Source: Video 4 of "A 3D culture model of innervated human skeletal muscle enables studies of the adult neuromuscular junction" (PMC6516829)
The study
The authors mix human muscle progenitor cells from patient biopsies (with some fibroblast-like cells) into a fibrin/Geltrex gel, seed it in a silicone (PDMS) channel with Velcro anchors at both ends, and let the cells differentiate. They compare these 3D tissues with flat 2D cultures, and in other experiments add stem cell-derived motor neurons.

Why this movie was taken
It is part of the functional characterization of the 3D muscle tissue without motor neurons. The muscle progenitors carry channelrhodopsin-2 (ChR2 H134R, fused to EYFP, EF1α promoter), an ion channel gated by blue light. The tissue, in its second week of culture, receives pulses of 470 nm light. Single-panel bright-field view, greyscale, so the EYFP is not shown; black bars at the sides are not part of the image. Red circles are added by the authors to mark the time and duration of each light pulse. The movie plays in real time; no clock or scale bar is given.

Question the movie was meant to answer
What, if anything, does the tissue do during and between the light pulses?

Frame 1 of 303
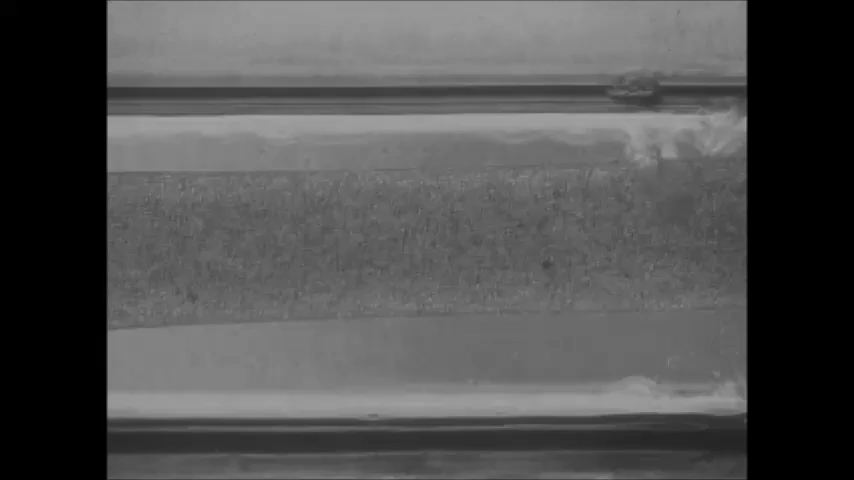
The tissue is a strip of engineered human muscle, suspended along a silicone channel between two anchors. Its progenitors were cast in fibrin/Geltrex; from other work on such cultures, they fuse into multinucleated myotubes that align along the axis of tension, while cells remodel and compact the gel. The band here fits that history: it has drawn away from both channel walls and has smooth, taut free edges, although individual myotubes and striations cannot be resolved in its grainy interior. It narrows slightly toward one end, where pale material beside it may belong to the anchorage.

With no motor neurons present, light has to stand in for the nerve. Blue light should open ChR2, letting cations in and depolarizing the myotube membrane; if it reaches threshold, action potentials would engage the voltage sensors in the T-tubules, the sarcoplasmic reticulum would release calcium, and sarcomeres would shorten. A twitch would therefore test the whole chain from membrane to myosin, and relaxation would test calcium reuptake.

No pulse marker is showing, so the tissue is unstimulated and this is its reference position. One frame cannot say whether it is quiescent, since cultured myotubes can also twitch spontaneously.

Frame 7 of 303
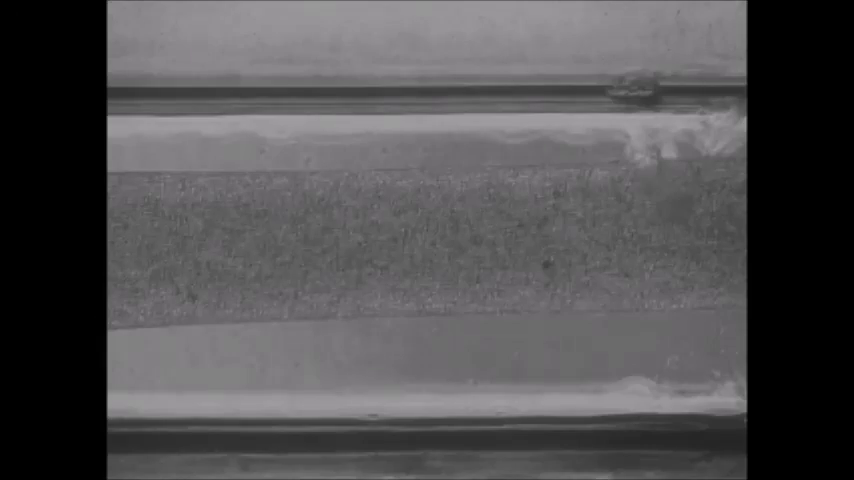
The muscle strip stays at rest over this short stretch, with no light-pulse marker showing. Its free edges and the dark spots within it keep their positions relative to the channel walls, so the myotubes are not shortening enough to displace the tissue. The faint overall change in tint is shared by the walls and the fluid, so it is not a tissue response.

The stillness suggests that the imaging light alone is not driving ChR2 hard enough to make the myotubes contract, and that no coordinated spontaneous twitch occurred. The strip is probably held by a steady balance between the anchors and the passive tension of cells and matrix. With only six frames elapsed, rare spontaneous twitches cannot be excluded, and bright-field would miss small depolarizations or calcium releases too weak to move the tissue. This gives a brief still baseline for judging the first pulse.

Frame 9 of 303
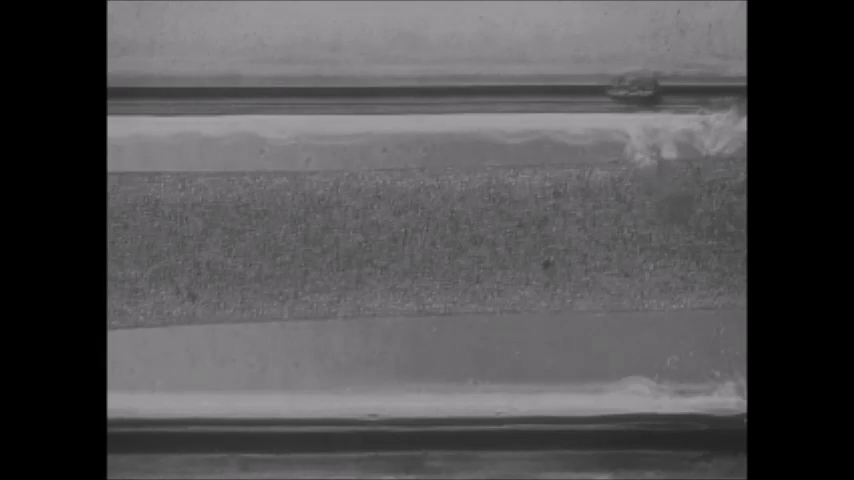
The muscle strip is still at rest, and no light-pulse marker has appeared. The dark spots embedded in the tissue and both free edges hold their places against the channel walls. The fine grain of the interior shimmers slightly, but without any shared direction, as image noise would. A contraction should instead carry neighbouring landmarks along together, because the myotubes and matrix are mechanically coupled.

This extends the unstimulated baseline by only two frames, so it adds little evidence against rare spontaneous twitches. It does show that the tissue is not visibly shortening or drifting just now. Whether the myotubes are electrically silent, or active below the level needed to move the strip, cannot be told from bright-field.

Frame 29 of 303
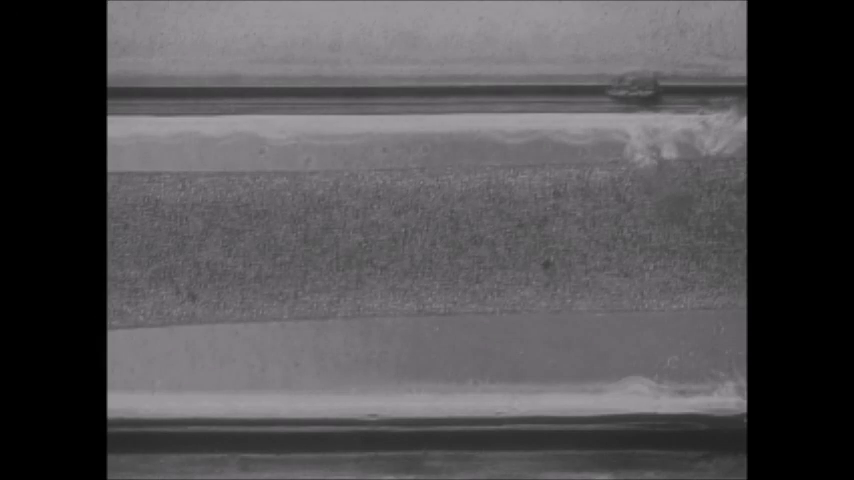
The muscle strip stays at rest, and no light-pulse marker has appeared. The dark spots inside it and both free edges keep their places against the channel walls throughout the interval, so the myotubes neither twitch together nor slowly build tension.

This stretch is more informative than the earlier ones. At an ordinary video rate (about 25–30 frames per second, my assumption), twenty frames last somewhat under a second. Twitches in engineered human muscle typically take a few hundred milliseconds to rise and relax, so a sizeable spontaneous one would probably have shown. The baseline therefore argues against rapid, repetitive, tissue-wide twitching, but not against rare twitches or activity in a few myotubes whose pull is absorbed by the surrounding matrix. Most ChR2 is presumably closed, leaving the membranes below threshold. The strip's responsiveness to blue light remains untested.

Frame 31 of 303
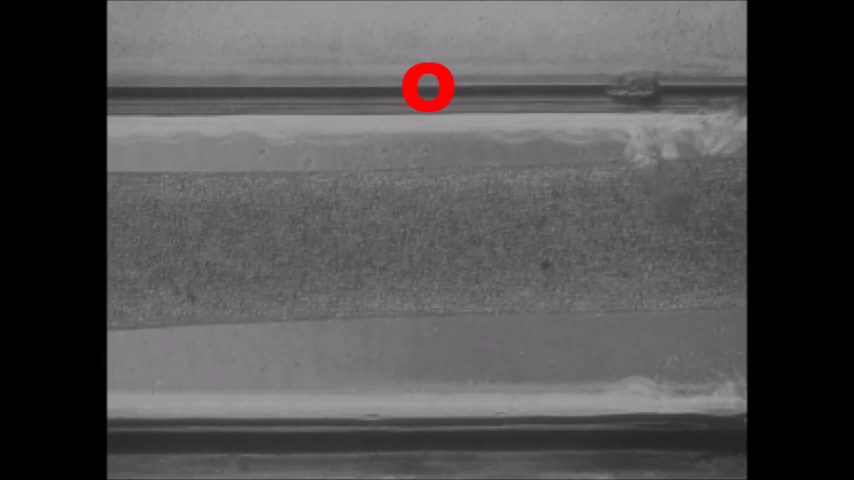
The first blue-light pulse has begun, and the myotubes have started to contract. With the marker now on, the whole visible strip has jumped along its long axis toward its wider part, by about 1% of the strip's width, while the channel walls and their attached debris stay put. The dark spots near the narrower end move about twice as far as the one near the wider end, so this is not simply a rigid shift of the tissue. The movement appears in the first marked frame.

The direction suggests that myotubes nearer the wider end, or beyond it and out of view, are shortening first or hardest and pulling the rest along, though that is a guess. The speed fits excitation-contraction coupling. In mice expressing the same channel in muscle, a limb moved within 66 ms of the light coming on (PMC4633712), and slow gel remodelling would not act this fast. The video refreshes only every two or three frames, so the true latency cannot be read. A spontaneous twitch coinciding with the pulse remains possible; repeated pulses would settle that.

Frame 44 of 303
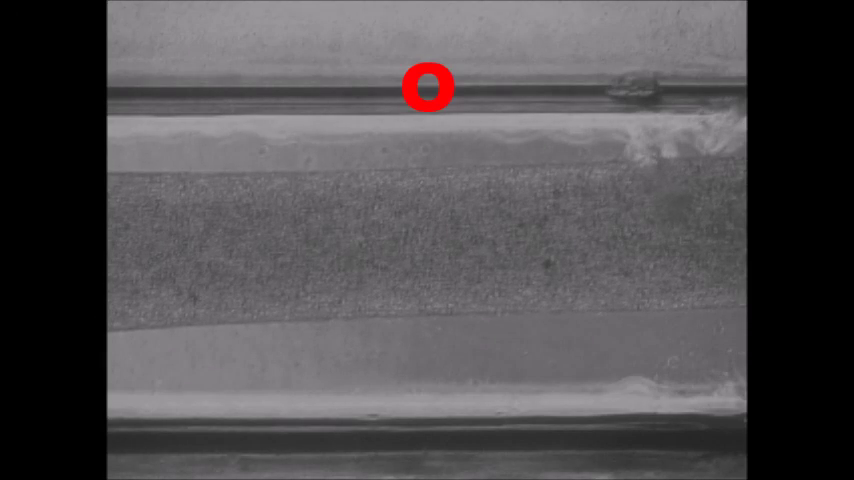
The myotubes are actively shortening while the blue light stays on, and the strip has not relaxed. The wider part reverses its first jump and moves toward the narrower end, past its resting place, while the narrower end is still drawn toward the wider part. The two ends therefore close on each other, and the visible segment shortens by about 0.5% at its peak, some eight frames after light-on (about 0.3 s at 25-30 frames per second, my assumption). By now the shortening has eased to about 0.2%, but the strip also lies displaced toward the narrower end and has begun to tilt within the still channel.

This sequence fits regions of the strip contracting at slightly different times or strengths between fixed anchors: whichever part pulls harder carries its neighbours along. The easing of local shortening under continuing light has parallels. In mouse muscle with this channel, one study saw force peak and then fall to baseline under continuous light (PMC4475236), while another saw no sag during pulses of up to a second (PMC4633712). Here the local shortening declines but the displacement does not, so tension is probably still being held somewhere along the strip.

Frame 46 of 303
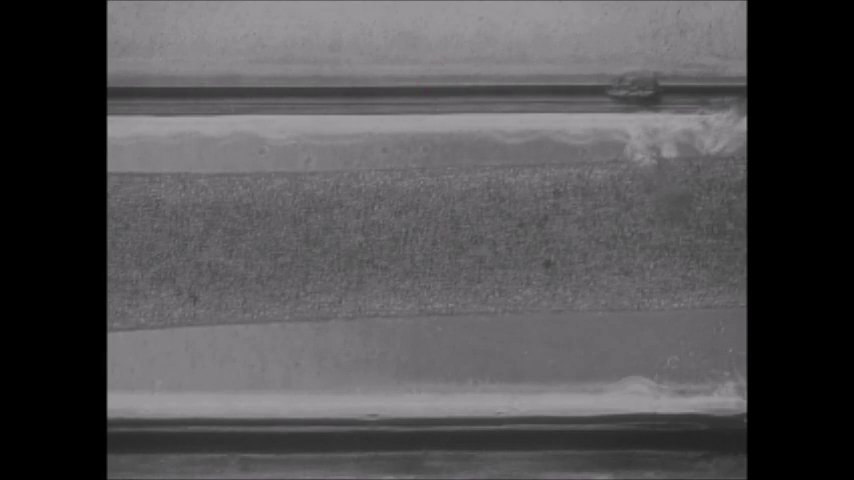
The first light pulse has ended, but the myotubes have not let go. The marker is gone, yet the embedded dark spots remain displaced, and the strip has tilted slightly further, with its narrower end swinging toward one channel wall and its wider part toward the other. Movement is therefore continuing across light-off, with no recoil.

In mouse muscle, ChR2 H134R closes with a time constant of about 20 ms and repolarization lags behind the end of the light (PMC4475236). These two frames span only about 70 ms at ordinary video rate (my assumption), too short for calcium reuptake and cross-bridge detachment to release the force. The sideways tilt suggests that the pull is off the strip's midline, perhaps because myotubes on one side, or near one anchor, are stronger. How long the displacement lasts in the dark will show whether it is ordinary twitch relaxation or a contraction that outlives the light.

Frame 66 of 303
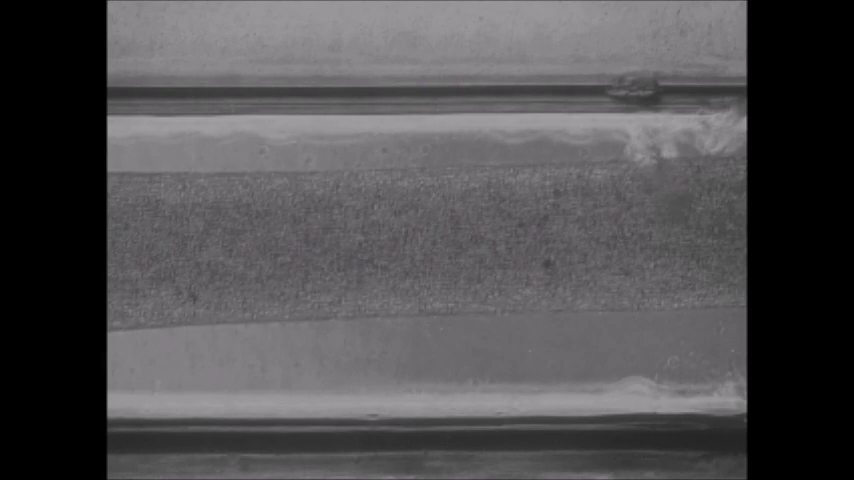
The strip stays contracted in the dark after the first pulse and is only now partly letting go. After light-off it swings further, with its displacement toward the narrower end and its sideways tilt reaching their greatest extent about four to ten frames into the dark. It then returns in small steps. By now the axial displacement has more than halved, but most of the tilt toward the wall near the narrower end remains.

About 20 frames of darkness, roughly 0.7-0.8 s at ordinary video rate (my assumption), is long for ChR2 closure alone, which takes tens of milliseconds. The visible segment has nearly regained its length, so it is probably being held aside by myotubes still under tension elsewhere along the strip. Slow calcium reuptake in immature myotubes, continued firing after the light, or slow recoil of the fibrin matrix could each keep it there; bright-field cannot tell them apart. Further return in the coming dark would complete the response.

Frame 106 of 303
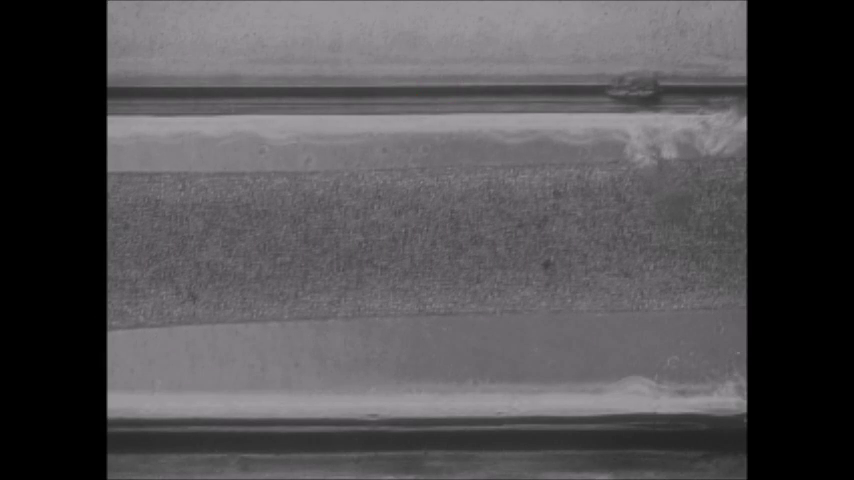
The muscle strip completes its relaxation in this interval and then comes to rest. Its remaining tilt fades gradually, and about 33 frames after light-off (1.1-1.3 s at 25-30 frames per second, my assumption) most of what is left is released in one quick step. After that, the dark spots and both free edges settle within a small fraction of a spot's diameter of their starting places.

A gradual decline ending in a quick release suggests active tension letting go, rather than the matrix alone creeping back, which should slow smoothly toward rest. The last active myotubes may have relaxed together, or stopped firing together; which of these occurred is a guess. The near-complete return shows that the anchors and matrix store the deformation elastically. No second pulse has come and no new twitch follows the release, so the strip's resting state is quiet, and one pulse has produced one long contraction lasting about 1.6-1.9 s in all.

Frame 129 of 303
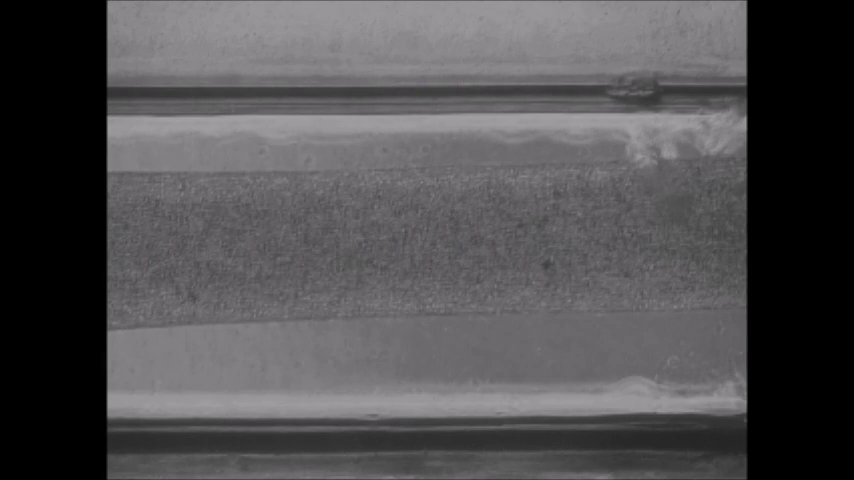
The muscle strip stays at rest in the dark, with no visible twitch and no second pulse marker. The embedded dark spots near both ends and the two free edges hold their places against the channel walls, and the interior grain shows no shared movement along the strip's axis.

About 50 frames have now passed since the contraction was released, roughly 2 s at ordinary video rate (my assumption). The myotubes are therefore neither twitching frequently nor slowly gaining or losing enough tension to shift the tissue. This strengthens the case that light caused the first contraction, but a repeat is still needed. Without motor neurons and with ChR2 presumably closed, most membranes are probably below threshold, although bright-field would miss electrical activity or calcium release too weak to move the strip.

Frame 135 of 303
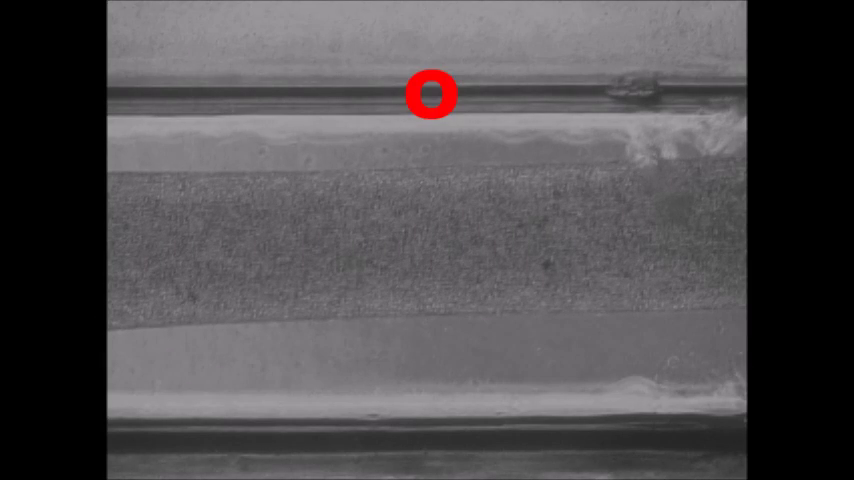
The second blue-light pulse has begun, but the muscle strip has not yet visibly responded. The marker first shows in this frame, and the embedded dark spots near both ends and the free edges keep their resting positions against the channel walls. This differs from the first pulse, when the strip had already shifted in the first marked frame.

The pulse may simply be too young. ChR2 should open within milliseconds, but action potentials, calcium release and enough cross-bridge force to move the matrix take tens of milliseconds, about one or two frames at ordinary video rate (my assumption). The hand-added marker may also be a frame or so out of step with the light, and the picture refreshes only every two or three frames. Alternatively, the response may be weaker: in voltage-clamped cells, this channel's peak current has not fully recovered after 3 s in the dark (PMC3772068), about the gap here. Movement in the next frames would favour delay; continued stillness would weaken the light-driven reading.

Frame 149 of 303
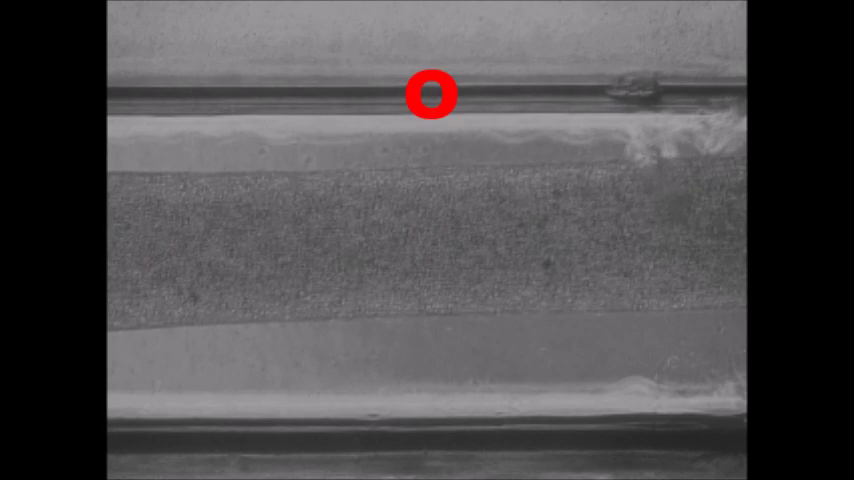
The myotubes contract in response to the second pulse, so the light-driven reading gains its repeat. The strip stays at rest for the first four marked frames. Then both ends of the visible segment are drawn inward in one step: the wider part moves toward the narrower end by about 1% of the strip's width, and the narrower end moves the other way by somewhat less. The segment shortens by about 0.5%, as in the first pulse. A dark spot toward the narrower end barely shifts along the axis because it lies near the point where the opposing movements cancel.

The shortening then eases only slowly and is still about 0.4% while the light is on. Convergence from both ends, against still channel walls, is what local sarcomere shortening would produce; a drifting stage or a pull from outside would move everything one way. The held force could come from ChR2's plateau current keeping the membranes depolarized, or from slow calcium reuptake. The equal shortening gives no sign that the rest period was too short for the channels to recover.

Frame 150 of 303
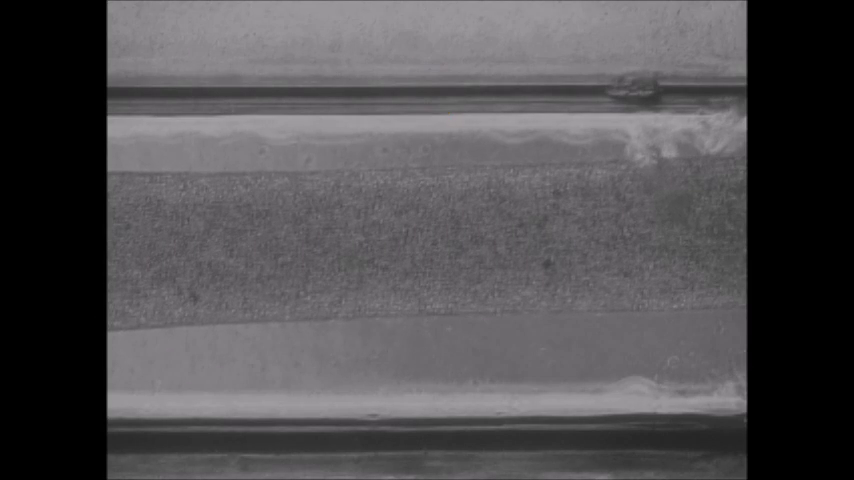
The second light pulse has just ended, and the strip remains contracted. In this single frame, the dark spots and both free edges keep the displaced positions they held late in the pulse, and the visible segment is still about 0.4% shorter than at rest.

One frame, about 35-40 ms at ordinary video rate (my assumption), is too short for release. ChR2 H134R closes with a time constant of about 20 ms (PMC4475236), so many channels may only now be shutting. The myotubes must still repolarize, pump calcium back into the sarcoplasmic reticulum and detach their cross-bridges before tension falls. After the first pulse the strip stayed displaced for over a second in the dark. If that is a property of the tissue, the contraction should again outlast the light; a prompt return would suggest that the first delay was exceptional.

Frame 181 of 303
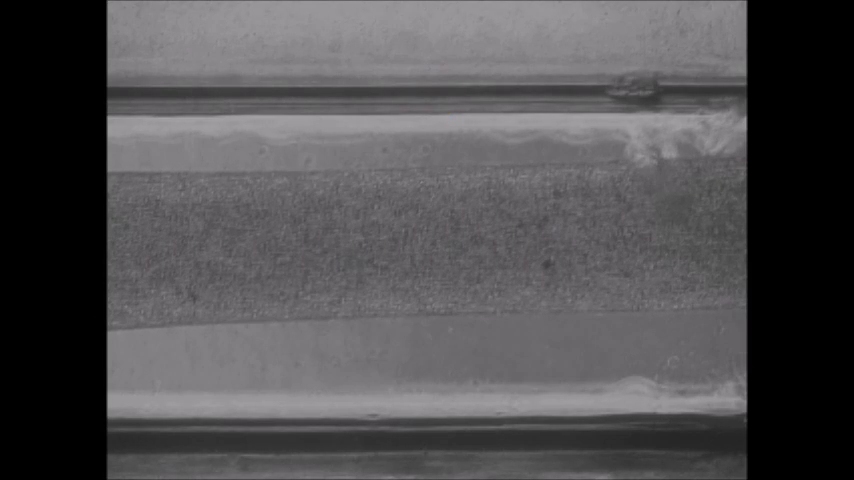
The contraction again outlasts the light, then lets go abruptly. In the dark after the second pulse, the local shortening fades over about 20 frames. Meanwhile the visible strip shifts further toward the narrower end and tilts, reaching its greatest displacement around 20 frames after light-off. About 29 frames after light-off (1.0-1.2 s at 25-30 frames per second, my assumption) the strip springs most of the way back in one step, and by now only a small offset remains.

The same sequence followed the first pulse: shortening in the light, a shifted and tilted posture in the dark, then a quick release after about a second. The posture is probably held by myotubes outside this segment, or on one side of the strip, that relax later than those within it. ChR2 closure is far too fast to set a one-second delay, so prolonged firing or lingering calcium is likelier. The repeat makes chance spontaneous twitches an unlikely explanation for the movements.

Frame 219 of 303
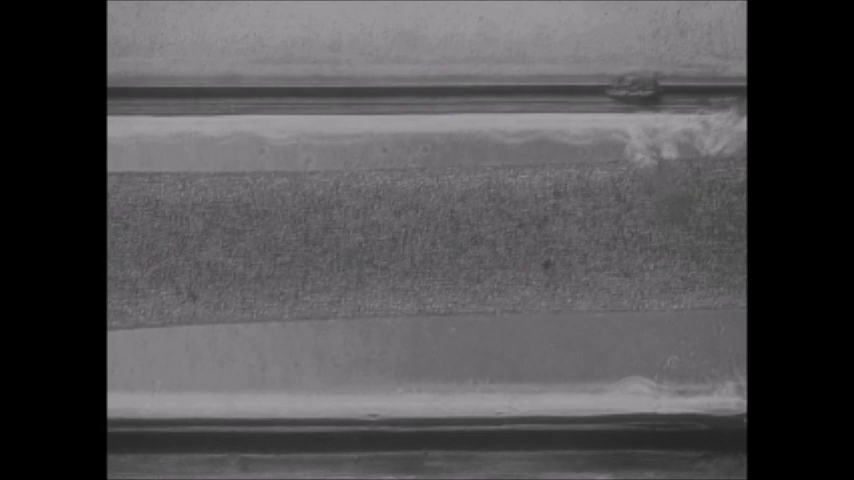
The muscle strip is at rest in the dark, with no third pulse marker and no visible twitch. After its quick release it settles through the last small offset, moving by only a tiny fraction of a dark spot's diameter toward its resting place over about 40 frames. The free edges hold their places against the channel walls.

This slow tail, unlike the abrupt release before it, is what viscoelastic recoil of the fibrin matrix would look like once the myotubes have stopped pulling, though a little decaying active tension could do the same. About 69 frames have now passed since the second pulse ended, roughly 2.5 s at ordinary video rate (my assumption). As after the first pulse, the myotubes stay mechanically quiet once the contraction has ended. Both contractions began in the light and none has begun in the dark, so light is the likely trigger. Subthreshold activity would go unseen.

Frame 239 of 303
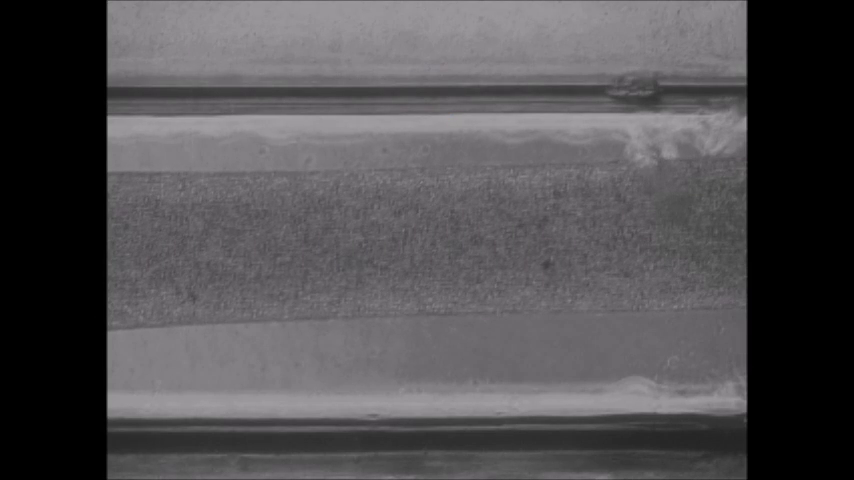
The muscle strip stays at rest in the dark: the myotubes show no visible twitch, and no third pulse marker has appeared. The embedded dark spots near both ends and the two free edges keep their places against the channel walls, so the strip is neither shortening nor noticeably relaxing further.

About 89 frames have passed since the second pulse ended, roughly 3 s at ordinary video rate (my assumption), about as long as the dark gap between the first two pulses. The two contractions began about 108 frames apart. A spontaneous rhythm at that spacing would therefore be due only in the next several frames, so this quiet does not exclude one. With ChR2 presumably closed, most membranes are probably below threshold, and a third pulse is the next test of the link between light and contraction.

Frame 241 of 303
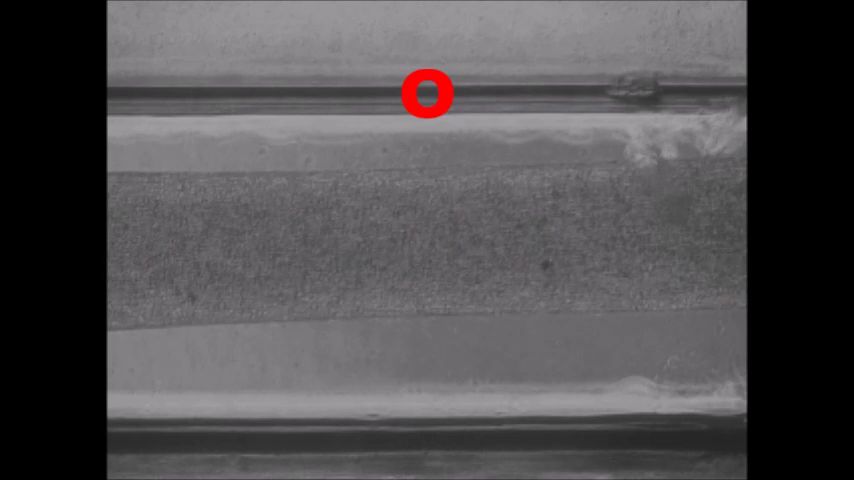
The third blue-light pulse has just begun, and the myotubes are already contracting. In the first marked frame the whole visible strip has jumped along its axis toward the wider part, by up to about 0.7% of its width, while the channel walls stay still. The dark spots near the narrower end move farther than the one near the wider end. This repeats the opening movement of the first pulse in direction and pattern.

A third match between light and movement makes coincidence with spontaneous twitching very unlikely. The response within one picture refresh fits light opening ChR2 directly in the myotube membrane, with no nerve or synapse needed, followed by calcium release and cross-bridge force. As before, the exact latency is hidden by the refresh interval of two or three frames. The shared direction again suggests that a stronger or earlier pull comes from the wider side, perhaps beyond the field, which carries the visible segment along before it shortens itself.

